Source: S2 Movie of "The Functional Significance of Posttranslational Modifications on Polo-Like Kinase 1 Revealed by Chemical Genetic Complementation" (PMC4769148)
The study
The authors use human hTERT-RPE1 cells whose only other Plk1 is an analog-sensitive, GFP-tagged version that the drug 3-MB-PP1 switches off. They add a second, drug-resistant Flag-tagged Plk1 carrying mutated modification sites and test which mitotic functions it can perform.

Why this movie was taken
It belongs to the time-lapse analysis of mitosis in cells with multi-site mutants. The cells here carry Plk1-Kin, in which seven phosphorylation sites of the kinase domain (not T210 or T214) are made non-modifiable, and are treated with 3-MB-PP1. S1 Movie is the wild-type Plk1 counterpart. Chromatin is labelled with H2B-FusionRed, shown in grey; one panel. Widefield imaging, 20X objective, 37°C, one image every 4 min for 16 h or more in the original recordings. The file has 254 frames but only about 13 distinct images; the time covered by this clip and its scale are not stated.

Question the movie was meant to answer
How do the chromosomes behave over time in a mitotic cell that relies on Plk1-Kin, and what becomes of that cell?

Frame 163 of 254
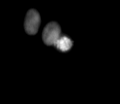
Human RPE1 cells carry their genome on chromatin marked by H2B-FusionRed, so the label reports both condensation and chromosome position. At mitotic entry, Plk1 normally helps centrosomes mature and separate into a bipolar spindle and helps kinetochores attach stably to microtubules. Chromosomes then line up on a plate, the spindle checkpoint is satisfied, and the sisters separate; Plk1 also helps start cytokinesis. Here 3-MB-PP1 silences the analog-sensitive kinase, leaving Plk1-Kin to do this work without seven modifiable kinase-domain sites, although the activating T210 remains. The test is whether this mutant can carry a cell through division.

One cell is in a long mitotic arrest. It looks like prometaphase, its chromatin compacted into a bright, lumpy, roughly round mass with fainter clumps extending toward the neighbouring nucleus, but it is not newly in mitosis. The same cell condensed its chromosomes near frame 33, held an edge-on metaphase plate from about frame 36 to 57, then shed chromosomes from both faces until the plate was gone by frame 71. At 4 min per image it has been in mitosis for almost 9 h. Wild-type RPE1 cells with inhibited PLK1 likewise often align and then lose alignment, called metaphase collapse (PMC6599003). Two neighbours are in interphase, with smooth, oval, dimmer nuclei; one partly overlaps the mitotic cell in projection.

The earlier plate argues that the spindle was once bipolar, so failure to make two poles at entry is unlikely. Detached chromosomes on a bipolar spindle, or a spindle that later collapsed, would both fit the round mass; poles are unlabelled.

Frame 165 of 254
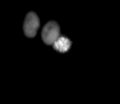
The Plk1-Kin cell is still in its prometaphase-like arrest, but its chromosomes are being rearranged. The fainter clumps that reached toward the neighbouring nucleus have joined a more even, rounded cluster, in which separate bright lumps now stand out, while a small protrusion persists on the opposite side. Microtubules pulling or pushing outlying chromosomes inward would produce this gathering, which would mean that this cell, hours after losing its plate, keeps at least some motile chromosome-microtubule interactions. Rotation of the whole set, a slight focus change, or the shrinking overlap with the neighbour's nucleus could also contribute.

The cluster has not flattened back into a plate and no anaphase sister sets have formed, so the alignment this cell once had is not being restored. The spindle checkpoint is probably holding off anaphase, although neither its activity nor the kinetochores are labelled. Both neighbours remain in interphase, with smooth, decondensed chromatin.

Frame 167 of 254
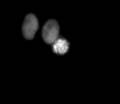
The Plk1-Kin cell remains in its prometaphase-like arrest, and its chromosomes are now held in a tighter, nearly round cluster. The protrusion on the side away from the neighbouring nucleus has been drawn back to a faint shoulder, probably because microtubule forces are collecting the last outlying chromosomes; rotation could also hide it. Individual chromosomes or arms now show as short bright rods, some fanning outward toward the rim. The chromatin therefore stays strongly condensed.

This fanned arrangement would fit arms pushed outward from a central spindle region, as in a monopolar rosette. Because the cell earlier held a plate, a monopole here would have to come from later collapse of a bipolar spindle, which has been described in PLK1-deficient cells (PMC8394630). But the centre is filled with bright chromatin rather than cleared, so the frames do not establish a monopole. An edge-on plate is absent. An end-on one is unlikely, since the round form arose as chromosomes left both faces of the plate, rather than by the plate simply turning. Both neighbours remain in interphase.

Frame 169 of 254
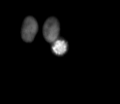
The Plk1-Kin cell has not advanced beyond its prometaphase-like arrest: its chromosomes stay in one round cluster of nearly unchanged size, with neither an edge-on plate nor separated anaphase sets. The gathering seen earlier has largely levelled off.

Within the cluster, chromosomes are still shifting. The bright patch near the middle has dispersed into a more even interior, and short condensed arms now project around much of the rim. Microtubules and motors acting on kinetochores and arms probably drive this shuffling, though rotation or a small focus change could produce some of it. Outward-pointing arms would fit a collapsed, monopolar array or unattached chromosomes around a disordered spindle; with no cleared centre and no pole marker, neither is favoured.

Persistent condensation suggests that Cdk1 activity remains high and the checkpoint unsatisfied, but neither is measured here. Nor can H2B show whether sisters are still paired inside the cluster: in RPE1 cells, PLK1 inhibition did not separate sisters early (PMC6599003), whereas long metaphase arrest from other causes can (PMC3149067). The neighbours remain in interphase and shift only slightly.

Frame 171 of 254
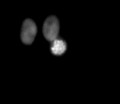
The Plk1-Kin cell remains stalled in its prometaphase-like arrest. Its chromosomes still form one round, strongly condensed set of about the same width, with no edge-on plate or separated anaphase sets.

Inside the set, chromosomes keep being repositioned: bright lumps gather again toward the middle, and a compact focus stands out at the rim on the side of the farther neighbour, while the rim arms look less distinct. Continued microtubule forces probably cause this, though tumbling of the whole set or slight defocus could blur the arms. The refilled centre gives no support for a cleared monopolar rosette, but does not exclude one.

At the original 4-min interval, which 254 distinct images over about 17 h would fit, this cell has now spent about 9 h in mitosis since condensing its chromosomes near frame 33. The wild-type Plk1 cell in the companion movie goes from condensation to anaphase in six or seven images, about 25 min. This is therefore a prolonged arrest, probably held by the checkpoint, rather than a modest delay. Both neighbours remain in interphase, their nuclei drifting slightly.

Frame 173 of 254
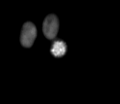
The Plk1-Kin cell is still held in its prometaphase-like arrest: its chromosomes remain one round, condensed set of unchanged width, with no edge-on plate or separated anaphase sets. Repositioning is now local. The bright central concentration thins again while a compact focus brightens off-centre, probably where chromosomes overlap or point along the viewing axis. The bright focus at the rim keeps its place, so wholesale tumbling, raised earlier, is a less likely explanation for this interval.

Short arms again project around much of the rim, so their earlier fading was transient and may have been defocus. A collapsed, monopolar array and chromosomes scattered around a disordered bipolar spindle both remain possible, because the centre is still occupied. Continued movement without lasting reorganization fits unstable kinetochore-microtubule attachments and a sustained checkpoint, but neither is labelled.

The adjacent interphase nucleus and the chromosome mass have moved apart, so they barely touch in projection. Both neighbours remain in interphase.

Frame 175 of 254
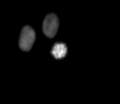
The Plk1-Kin cell is still held in its prometaphase-like arrest: its chromosomes remain one round, strongly condensed set of nearly unchanged width, with no edge-on plate or separated anaphase sets. At the original 4-min interval, about 9.5 h have passed since it entered mitosis and about 7 h since its plate was lost, so a sustained checkpoint arrest is the likely state.

Chromosomes are still being repositioned within the set. The bright rim focus, steady at first, fades late in the interval and leaves a small projecting arm. Meanwhile, the off-centre focus lengthens into bright rods with darker gaps between them. Kinetochore and arm forces probably move these chromosomes locally, but because that rim landmark has faded, modest rotation or a focus change is again possible. The centre has not cleared, so a monopole is still unproven.

The set and the adjacent nucleus have moved farther apart, opening a clear gap. The other neighbour's nucleus drifts as a unit, probably through cell migration, and both neighbours stay in interphase.

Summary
A mitotic cell converts spindle forces into aligned chromosomes, and the checkpoint delays sister separation until kinetochores are attached. Plk1 normally supports both centrosome separation and attachment; here, Plk1-Kin must do so while 3-MB-PP1 silences the other kinase. The cell condenses its chromosomes near frame 33 and aligns them on an edge-on plate by frame 36, but cannot keep them there: from about frame 57 chromosomes leave both faces, and by frame 71 only a round cluster remains. Frames 163–175 sample this long arrest. Outlying clumps join the cluster by frame 167, probably through microtubule forces, and from 169 to 175 the cluster keeps nearly the same width while lumps and short arms shift within it. No plate returns and no anaphase sets form. A sustained checkpoint is the likely reason, although it is not labelled. Two neighbours stay in interphase through frame 175. At 4 min per image, which the 254 distinct images fit, frame 175 lies about 9.5 h after mitotic entry.

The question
The movie answers largely. This Plk1-Kin cell can congress its chromosomes but cannot maintain the plate, and it never reaches anaphase: at frame 254, about 14.7 h after entry, it is still arrested with condensed chromosomes, having neither divided, exited nor visibly died. The wild-type Plk1 cell in the companion movie reaches anaphase six or seven images (about 25 min) after condensation. Inhibiting PLK1 in RPE1 cells, including analog-sensitive cells given 3-MB-PP1, causes the same sequence, called metaphase collapse (PMC6599003), so Plk1-Kin probably fails to supply that function. Its earlier plate argues against a failure to form two poles at entry; without pole or kinetochore markers, later spindle collapse cannot be told from lost attachments. The fate after frame 254 is not shown, and one cell cannot establish how often the mutant fails.

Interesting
1. The plate forms within about three images, holds for about 21 (1.4 h), then sheds chromosomes from both faces (frames 57–71). The collapse is clear, its cause uncertain: unstable attachments, ruptured centromeres or lost sister cohesion. It begins about 100 min after entry, sooner than the roughly 6 h reported for cohesion-loss scattering in CENP-E-inhibited RPE1 cells (PMC3149067). Imaging paired kinetochores and PICH-coated threads would separate these.

2. Chromosomes keep shifting inside a stable outline: the rim focus and central rods change between frames 173 and 175, and the rim focus is bright again at frame 176. Attachments may form and fail repeatedly, but I am only moderately confident, because rotation or focus changes could mimic this. Faster 3D kinetochore tracking with Mad1 or Mad2 would separate these possibilities.

3. The farther interphase neighbour of frames 163–175, which travels over half its nuclear length in that time, later enters mitosis near frame 241, aligns by about 245 and separates its sisters at 253, about 48 min later. The division is clear. It may have enough Plk1 function through different Plk1-Kin levels or incomplete inhibition; this is a guess. Measuring Flag-Plk1 and GFP-Plk1 in each filmed cell, then scoring many cells, would test it.

